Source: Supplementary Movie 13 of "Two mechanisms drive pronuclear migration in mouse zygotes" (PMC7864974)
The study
The authors film living mouse eggs fertilised in vitro, from the formation of the male and female pronuclei onwards, and perturb the cytoskeleton to ask how the pronuclei move from the cell periphery towards the centre.

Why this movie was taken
The female pronucleus normally forms deeper in the cell than the male one, held away from the surface by the meiosis II spindle remnant. A low dose of nocodazole, which partially depolymerises this remnant, was used to make it form closer to the surface. Left: DMSO control. Right: 1 µM nocodazole. Both zygotes express EGFP-UtrCH, which labels F-actin, and mScarlet-Spire2 (not shown). Each panel is a single-plane Airyscan close-up near the forming female pronucleus. Colour is F-actin intensity, apparently from dark blue (low) through green and red to grey (highest). The printed clock runs from 0 to 1365 s, about 35 s per frame; 0 s is the start of acquisition. Scale bar 5 µm.

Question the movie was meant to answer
How is F-actin distributed around the female pronucleus and the nearby cell surface over time, and does this differ between the two conditions?

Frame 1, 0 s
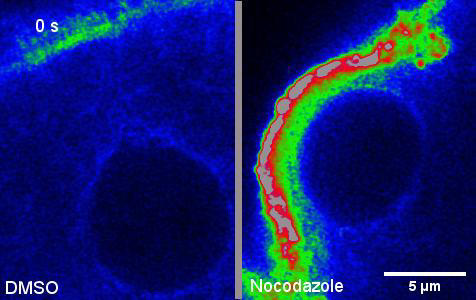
The female pronucleus forms around the maternal chromosomes after the egg completes meiosis II, and it must then reach the zygote's centre to meet the male pronucleus. Actin works here on two scales: a contractile cortex under the plasma membrane, and a fine cytoplasmic mesh which, in mouse oocytes, is nucleated by Spire and formin-2; in zygotes this mesh and myosin-Vb centre the pronuclei (PMC4725770). Chromatin near the surface also induces an actin-rich cortical cap, in oocytes through Ran-GTP, Cdc42 and Arp2/3 (PMC3690527). The spindle remnant normally keeps the new pronucleus away from that surface; weakening it with nocodazole tests what proximity does to actin.

At the first time point the female pronucleus has already formed in both zygotes, as a rounded, EGFP-UtrCH-poor compartment with a faint F-actin rim. The control pronucleus lies roughly 7 µm beneath a gently curved cortex with only modest F-actin. The nocodazole-treated one lies within about 2–3 µm of the surface, and the cortex bulges around it, carrying a thick, intense F-actin cap that grades inward almost to the pronuclear edge. The cap follows the pronucleus's contour, consistent with a local chromatin signal; in other work egg chromosomes still induce such cones in 1 µM nocodazole (PMC2746308). Nocodazole can itself raise cortical contractility through GEF-H1 and RhoA, and one plane cannot separate these or reveal movement yet.

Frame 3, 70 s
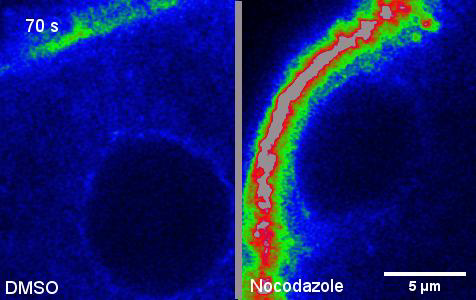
In the nocodazole-treated zygote, the bulge over the female pronucleus is flattening into a broader, gentler dome. The cortex on both flanks, pinched inward at first, moves out by roughly 1.5–2 µm, most of it in the first 35 s, while the apex does not retreat and even creeps outward by about 0.3 µm. Flattening probably reflects relaxing tension at the base, or pressure and flow from the cytoplasm, rather than disassembly of the cap: its F-actin core stays intense, becomes more continuous and covers more area. The pronucleus follows the apex and remains about 2–3 µm from the cortex, so there is no inward migration yet. Its far-side rim fades and the cap's outer edge blurs, so part of the reshaping may come from the cell rolling or drifting through the plane.

The control pronucleus holds its depth beneath a modest cortex, and its outline becomes smoother and rounder, perhaps as the envelope fills out. The contrast between conditions therefore persists, still without distinguishing a chromatin signal from GEF-H1/RhoA.

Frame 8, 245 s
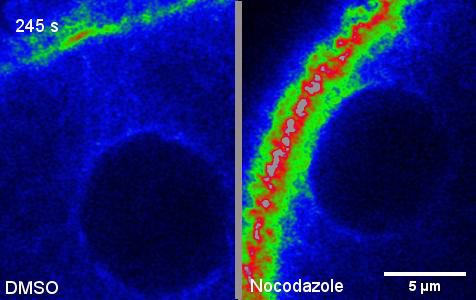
In the nocodazole-treated zygote, the cortical cap and the female pronucleus are shifting inward together, mostly after 175 s, so the pronucleus has not yet separated from the surface. The remaining dome flattens as the cap's crest over the pronucleus retreats by about 0.8 µm, and the near pronuclear edge retreats by about 1 µm, leaving their spacing near 2–2.5 µm. Cortical tension could be pressing the bulge flat, but cell rotation could produce the same shift. The pronuclear profile also enlarges, through real swelling or a section closer to its equator.

The cap's densest F-actin breaks from a continuous band into patches from about 105 s onward and loses roughly three-quarters of its area, while the cap as a whole covers the same area and its moderate F-actin reaches the pronuclear edge. Filaments are therefore probably turning over and spreading inside a cap of constant extent, though the cap also blurs outward, so oblique sectioning may contribute.

The control pronucleus stays about 7 µm deep. Its cortex gains only a small local F-actin streak, so proximity to the pronucleus still goes with the strong cap.

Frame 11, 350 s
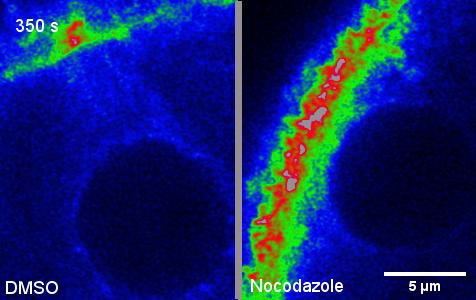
In the nocodazole-treated zygote, the female pronucleus keeps moving inward with its cortex rather than detaching from it. Over 105 s the near pronuclear edge retreats by about 1.2 µm and the facing cap by about 1.1 µm, so the spacing stays near 2–2.5 µm. The dome is now almost straight. This coupled motion fits pressing by a taut cortex or whole-cell rotation better than independent transport along cytoplasmic actin. The densest F-actin patches rearrange between time points and become concentrated opposite the pronucleus, which suggests turnover within a maintained cap. The increasingly ragged outer edge could reflect an oblique section.

In the control, the pronucleus stays at about the same depth while the small cortical streak condenses, mostly after 280 s, into a brighter focus. Faint cytoplasmic F-actin strands span the region between this focus and the pronucleus. They may mark the spindle-remnant axis near the polar-body site, but no microtubule label tests that. The focus lies to one side and remains far smaller than the nocodazole cap.

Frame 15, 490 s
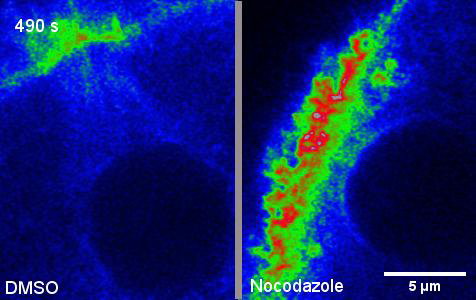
In the nocodazole-treated zygote, the female pronucleus may be starting to separate from its actin cap. After 385 s, when moderate F-actin nearly touches a slightly flattened pronuclear edge, a clearer F-actin-poor zone opens between them. The distance from cap crest to pronucleus rises from about 2 to 2.5–3 µm. Transport, or the cap thinning from its inner side, could explain this, but the pronucleus also slides along the cortex, so rotation remains possible.

The cap is also remodelling. Its densest patches shrink, and F-actin thins sharply at the upper flank but persists opposite the pronucleus. Outward, finger-like projections suggest microvilli or ruffles. By 455 s, a roughly 1 µm F-actin ring and a smaller spot lie just inside that thinning flank; the ring breaks up by 490 s. These may be actin-coated vesicles or internalised membrane, though obliquely cut cortical folds could look similar.

In the control, the cortical focus fades by 385 s and spreads into a broader wedge, so its condensation was transient. Faint strands still span the gap to a pronucleus at similar depth.

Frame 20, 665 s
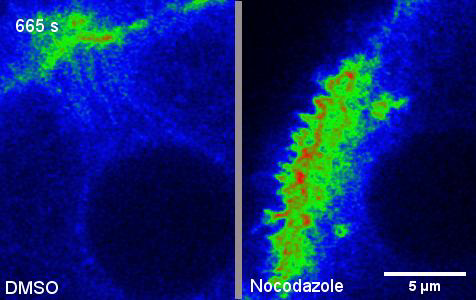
The female pronucleus in the nocodazole-treated zygote is now pulling away from its actin cap, which strengthens the case for separation. Its near edge moves inward by about 0.9 µm while the cap's crest hardly follows, widening the crest-to-pronucleus distance to about 4 µm and opening a clear F-actin-poor zone from about 595 s. The cap weakens as this happens: its densest F-actin fragments, mostly after 560 s, its total area falls by about a fifth, and its upper end recedes by roughly 2 µm. Waning chromatin signal with distance would fit, but so would drift of the cell through the plane. The outer surface sharpens into a row of short actin-filled projections, probably microvilli or membrane folds. Chromatin-induced caps normally exclude microvilli (PMC2746308), so their appearance would fit a cap losing its polarised character. Beneath the upper flank, the F-actin clump persists and changes shape, and another spot lies near the lower flank, so these could be vesicles or detached actin clusters.

In the control, clearer F-actin strands fan from the cortical wedge toward the pronucleus, especially from 595 s. They may be actin associated with the spindle remnant. The pronucleus stays at about the same depth, so the strands are not visibly moving it.

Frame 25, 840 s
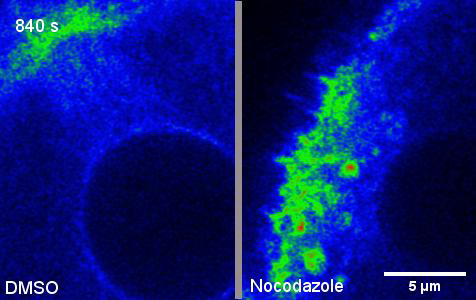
The nocodazole-treated zygote is thinning its actin cap while the female pronucleus keeps pulling away. The near pronuclear edge moves inward by roughly 0.7 µm as the cap's outer surface stays nearly in place, so their separation now reaches about 5 µm. The cap's area falls by nearly a third, and loss of the densest F-actin comes mainly between 700 and 770 s, leaving a looser, patchy mesh. The cytoplasmic F-actin signal holds steady, so bleaching does not explain the loss. This fits a chromatin signal weakening with distance, although slow recovery of the cortex or drift through the plane could also thin the cap.

The clump beneath the upper flank rounds into a compact focus by 770 s, then disperses within 35 s; another appears opposite the pronucleus at 840 s, and a third persists near the lower flank. Brief foci suggest actin assembling transiently on vesicles, or vesicles crossing the plane.

In the control, cortical actin becomes more diffuse and the strands blur by 840 s, while the pronucleus's cortex-facing rim brightens. The pronucleus enlarges, its profile radius growing from about 4.65 to 5.0 µm. Its edge shifts about 0.7 µm, but the cortex shifts with it and the distance between them stays near 7 µm. This is growth and slight drift of the cell, not inward migration.

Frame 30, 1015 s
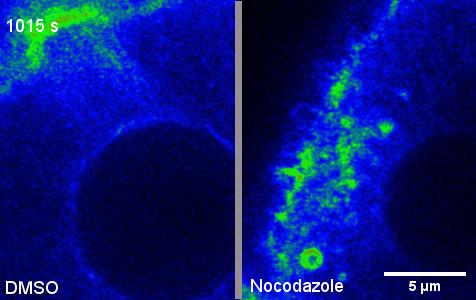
The nocodazole-treated zygote keeps dismantling its actin cap, but the female pronucleus has almost stopped retreating. Its near edge moves inward by at most about 0.5 µm, while the cap loses over a third of its area and its mesh opens into separate outer and inner clusters. Cap loss is therefore not simply proportional to distance: a delayed response to a weaker chromatin signal, cortical recovery or drift through the plane could all explain it.

The focus near the lower flank stays in place throughout and resolves into an F-actin ring about 1.4 µm wide by 1015 s, so it far outlives the brief foci beside it. It is probably an actin-coated vesicle or a cross-cut membrane fold. An F-actin arm extends from the cap toward the pronucleus's upper shoulder by 945 s, leaving a compact focus at 1015 s.

In the control, strands between the cortex and pronucleus reappear at 875–945 s and then blur into a cone. The pronuclear profile enlarges further, to a radius of about 5.3 µm, consistent with swelling or a section nearer its equator, without inward migration.

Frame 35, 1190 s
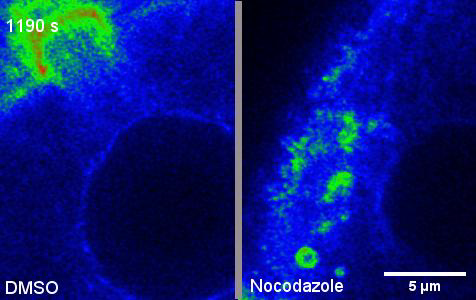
In the nocodazole-treated zygote, the remaining F-actin is reorganising from a continuous cap into separate structures. The inner mesh condenses into rounded, sometimes ring-like foci by 1120 s; one brightens sharply at 1155 s, and by 1190 s they have become irregular clumps, while the outer layer thins into loose patches. Actin assembling in pulses on vesicles would fit, as would vesicles or membrane folds crossing the plane. The ring near the lower flank persists in place and brightens briefly on one side at 1050 s, so its coat is probably dynamic. The pronuclear edge barely moves, so cap remodelling continues without further retreat.

In the control, cortical F-actin strengthens, mainly from 1120 s, into a dense arch with an inward arm, perhaps at the polar-body attachment; strands show at 1120–1155 s, then blend into it. The inward growth of this arch brings dense F-actin to about 5 µm from the pronucleus, which itself stays at the same depth, shifting sideways by about 0.7 µm with a clearer rim. Strong cortical actin can thus form without a shallow pronucleus. It arises here where the strands meet the cortex, so it is probably a different structure from the nocodazole cap rather than evidence against an effect of proximity.

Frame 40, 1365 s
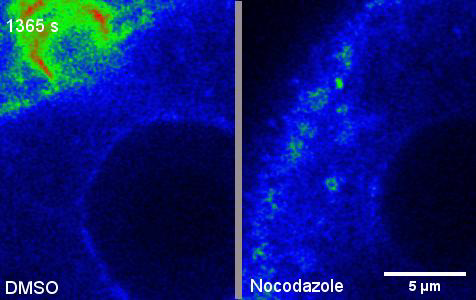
The nocodazole-treated zygote now loses most of what remained of its inner actin cap, leaving a thin, patchy cortex. Within 35 s the clumps shrink to a few compact foci. The brightest peaks at 1225 s, contracts by 1260 s and is weak by 1295 s. The long-lived ring near the lower flank stays intact to 1260 s, then fades in place, mostly within 35 s, to a faint haze by 1330 s. Its actin coat probably disassembled, though the structure could have left the plane. Opposite the pronucleus, a small ring lights up at 1365 s within about 0.3 µm of where a clump had faded by 1330 s. This looks like F-actin reassembling on a lasting structure, or that structure re-entering the plane. The pronuclear edge hardly moves, so cap loss again proceeds without visible retreat.

In the control, cortical F-actin strengthens into dense segments around a less dense interior, perhaps a polar-body neck or folded cortex. The pronucleus shifts by no more than about 0.3 µm and keeps its depth, so it shows no migration. The initial contrast has thus reversed: the cap beside a shallow pronucleus was transient in this plane, and its cause remains unresolved.

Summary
After meiosis II, the female pronucleus must travel to the zygote's centre. Spire and formins build a cytoplasmic F-actin mesh in mouse eggs, while the cortex can form actin-rich caps near chromatin. The spindle remnant normally keeps this pronucleus away from the surface.

The nocodazole-treated zygote starts with its pronucleus 2–3 µm beneath a bulging, dense F-actin cap. The bulge flattens by about 350 s, at first as its flanks move out and then as cap and pronucleus move inward together, consistent with cortical pressing or cell rotation. Their separation becomes clear between 490 and 665 s and reaches about 5 µm by 840 s. The cap fragments from about 595 s and leaves a thin, patchy cortex by 1365 s, after the pronucleus has nearly stopped retreating. Cytoplasmic F-actin stays steady, so this is not bleaching.

The control pronucleus stays about 7 µm deep and grows from a radius of about 4.2 to 5.4 µm without clear inward migration. Faint F-actin strands intermittently span the gap to a cortical region that strengthens late, mainly after 1120 s. One plane cannot exclude rotation or drift.

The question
The movie answers this partly. F-actin forms only a faint rim around either pronucleus, so the main difference lies at the nearby cortex. At 0–245 s the shallow pronucleus in nocodazole faces a thick, intense cap that reaches almost to its edge, while the control has a thin cortex. By 665 s the nocodazole cap is fragmenting as the gap widens; by 1015 s it is a loose mesh. At 1365 s the control's distant cortex is brighter, reversing the contrast, though probably as a different structure where its strands meet the cortex.

With one zygote per condition and one plane, this movie alone cannot separate proximity from nocodazole or drift. The study's Supplementary Movie 8, described without any drug, favours proximity: a shallow male pronucleus starts under an equally dense cap, which thins as the pronucleus moves in over a similar time. In other work chromatin induces such cones in 1 µM nocodazole too (PMC2746308).

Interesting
1. The early flattening bulge resembles the fertilisation cone above the male pronucleus, which regresses by the time pronuclei form (PMC2746308). The female pronucleus near the surface thus seems to behave like a male one, and cortical flattening may push either inward. Good confidence in the coupled motion and the resemblance, low in the cause. Test with volumetric imaging using whole-cell landmarks, RhoA/ROCK or myosin inhibition, and a Ran-GTP block.

2. Micrometre-sized F-actin rings and foci appear beneath the dissolving cap, as similar foci do beside the male pronucleus in Supplementary Movie 8. One near the lower flank is a clear ring at 1015 s and has faded by 1330 s; a smaller one lights up opposite the pronucleus at 1365 s, where a clump had faded. They may be actin-coated endocytic or Rab11a vesicles, since Spire and myosin V can assemble on Rab11 membranes (PMC5021521), or cross-cut membrane folds. Confident they exist, unsure of identity. Test with membrane dye, Rab11a, the recorded Spire2 channel and fast z-stacks.

3. The control's strands fan from the pronucleus toward the cortical wedge (665 s), which later becomes an arch (1365 s). They may be actin on the spindle remnant, ending near the polar-body neck. Low confidence. Test with microtubule and midbody labels, and by cutting the strands with a laser.

